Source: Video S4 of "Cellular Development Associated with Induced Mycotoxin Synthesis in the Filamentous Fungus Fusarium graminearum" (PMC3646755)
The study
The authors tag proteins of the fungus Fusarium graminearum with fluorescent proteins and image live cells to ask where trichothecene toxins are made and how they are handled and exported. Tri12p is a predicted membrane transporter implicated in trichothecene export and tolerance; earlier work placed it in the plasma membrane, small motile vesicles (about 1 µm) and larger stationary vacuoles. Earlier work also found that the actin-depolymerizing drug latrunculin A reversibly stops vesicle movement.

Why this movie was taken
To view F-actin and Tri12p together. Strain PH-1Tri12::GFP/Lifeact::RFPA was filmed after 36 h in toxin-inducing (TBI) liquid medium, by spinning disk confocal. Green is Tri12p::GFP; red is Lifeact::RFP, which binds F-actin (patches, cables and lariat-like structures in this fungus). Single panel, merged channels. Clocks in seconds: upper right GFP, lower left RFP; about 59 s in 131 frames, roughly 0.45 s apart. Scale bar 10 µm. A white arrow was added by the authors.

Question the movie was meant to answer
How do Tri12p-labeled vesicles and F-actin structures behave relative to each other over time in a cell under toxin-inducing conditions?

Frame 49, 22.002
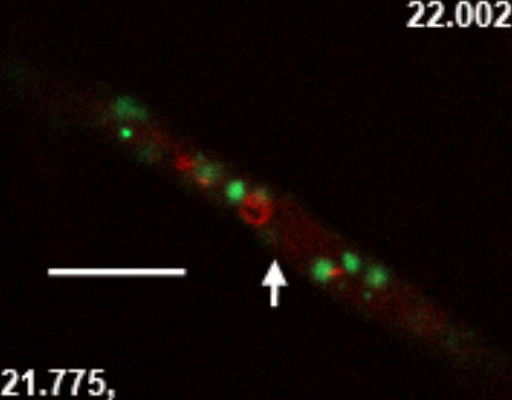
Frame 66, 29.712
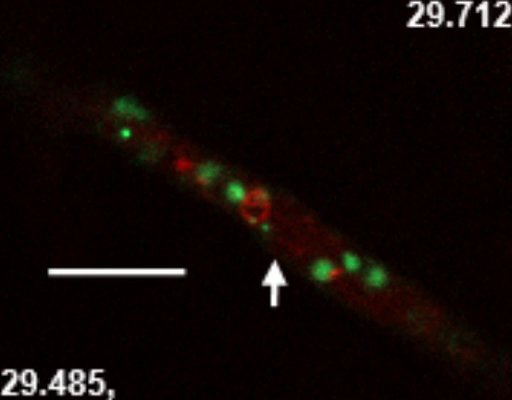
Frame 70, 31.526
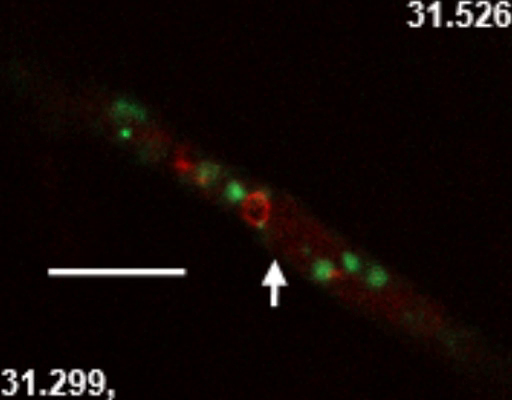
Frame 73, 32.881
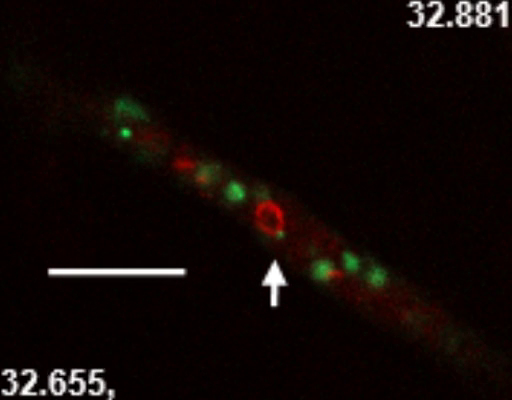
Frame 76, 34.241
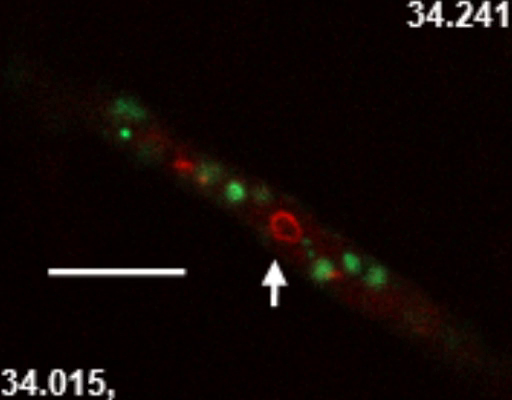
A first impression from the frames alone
The actin ring tends to shift toward whichever side carries a small Tri12p vesicle. Seen: a punctum is on the far rim when the ring first shifts off the parked compartment (about 18-20 s). A punctum leads the rim during the fastest ring run (31.5-34.2 s). While a vesicle sits on the rear side (38.8-40.6 s) the ring lies farthest back, and it edges forward again once the vesicle has returned to the front (42-45 s). In a later forward step (50-51.5 s) a vesicle stands ahead of it. Counter-evidence: the ring stays nearly still at 29.3-31 s and 45-49 s with a punctum on or beside it, and at 53-55 s it retreats while the vesicle goes forward. The GFP delay exaggerates a vesicle's lead. Inference: a vesicle-borne motor may intermittently pull the ring, or the ring's filaments may serve as a movable track that recoils under the motor. In either case the ring would be cargo or substrate rather than a passive neighbour.

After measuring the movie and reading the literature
Actin ring sometimes advances behind a vesicle
In one fungal cell three of four forward moves of an actin ring happened with a small toxin-transporter vesicle on its leading edge, as the authors already described, but only one of four contacts gave a large move and the ring did not follow a vesicle backward.

Cause cannot be tested here: one ring in one cell, with no motor label, drug or mutant. The two tests that could be added, vesicle lead and repeat in the companion movie, both came out negative.

Vesicles carrying the toxin transporter Tri12p need actin to move. In this movie an actin ring about 1.7 um across leaves a parked compartment and travels along the hypha. The first reader proposed that it shifts toward whichever side carries a vesicle.

The forward half is partly real. I tracked the ring in two ways and corrected for the GFP delay. Parked compartments were still to 0.03 um, so the field was not drifting. Three of four forward bouts had a vesicle on the front rim; the fourth had one only about 2 um ahead. In the clearest bout a vesicle appeared on the ring's side at frame 65, reached the front by 68 and waited about a second. The ring then ran 2.5 um at 0.9 um/s and stopped as the vesicle pulled away.

Much counts against a simple rule. Of four rim contacts only one gave a large move; the others gained 0.2-0.4 um. None of four retreats was dominated by a rear vesicle, and 12 of 16 backward frames had no rim vesicle. During one retreat the vesicle was mostly in front. Shuffled-track tests gave p from 0.01 to over 0.2 by definition used, uncorrected. The correlation of vesicle side with ring velocity peaks at zero lag, so no vesicle lead is measured. The ring was no more elongated to any clear degree with a vesicle (0.123) than without (0.108), so I no longer count its stretch as evidence.

In the companion movie of the same strain a vesicle sat near a lariat tip in 110 of 131 frames without net movement toward it, though that lariat looks anchored.

The best account is occasional towing by a front-attached vesicle, about even odds. A shared unseen track is the main rival. Recoil after release is weak: one of four releases, or two with a wider cut-off.

The source paper already says vesicles lead lariats and may be their attachment point, and names this movie; Figure 4Q-T shows the contact. What remains is small: one full episode of a vesicle moving to the front before a run, and a count showing that most contacts move the ring little and retreats do not follow a rear vesicle.

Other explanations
Shared unseen cable or local flow carries both: about 30%. For: zero-lag correlation, the vesicle outruns the ring, a second vesicle also moves forward at frames 66-69. Against: the vesicle waits on the rim before the run; parked compartments are still; steps of other puncta ahead do not follow ring steps (r=0.03, n=18).

Chance, with the vesicle walking round the rim as a track: about 15%. For: borderline uncorrected p values, 3 of 4 contacts with little net movement, ring movement without contact. Against: 3 of 4 forward bouts had a front punctum.

Strict two-sided rule: below 5%. 0 of 4 retreats were rear-punctum dominated; a simulated steady pull was detected in 300 of 300 runs.

Artefact (drift, channel lag): below 5%. Out-of-focus vesicles remain possible hidden movers.

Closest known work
Nearest: PMC3646755 (source, opened): same movie, same claim of vesicle-led translocation. Left as new: one episode of a vesicle moving to the front rim before a run, and the counts of retreats and unproductive contacts. PMC5794197 (passages): myosin I and actin in Fusarium toxisome formation; suggests studying myosins that move Tri12 vesicles; no towed ring in those passages. PMC4860496 (passages): Aspergillus actin cables elongate and shrink at about 0.6 um/s; excess Lifeact slows actin; its rings are septal. PMC3432474 (passages): myosin XI-K on vesicles along F-actin in plants; no filament towing in those passages. PMC5021521 (abstract only): Rab11 vesicles couple actin nucleators and myosin V.

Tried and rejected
First punctum detector gave false peaks from flickering compartments; replaced. Ring elongation as evidence of pull: dropped, similar with and without contact. Vesicle lead: not found by cross-correlation. Two-sided rule: rejected. Drift: rejected. S3 repeat: negative. The p values come from several cut-offs and are uncorrected. Not possible here: simultaneous two-camera imaging, drug or motor mutant, more cells, a no-vesicle control. Ten searches of openly licensed papers found no other vesicle-towed actin ring in fungi.

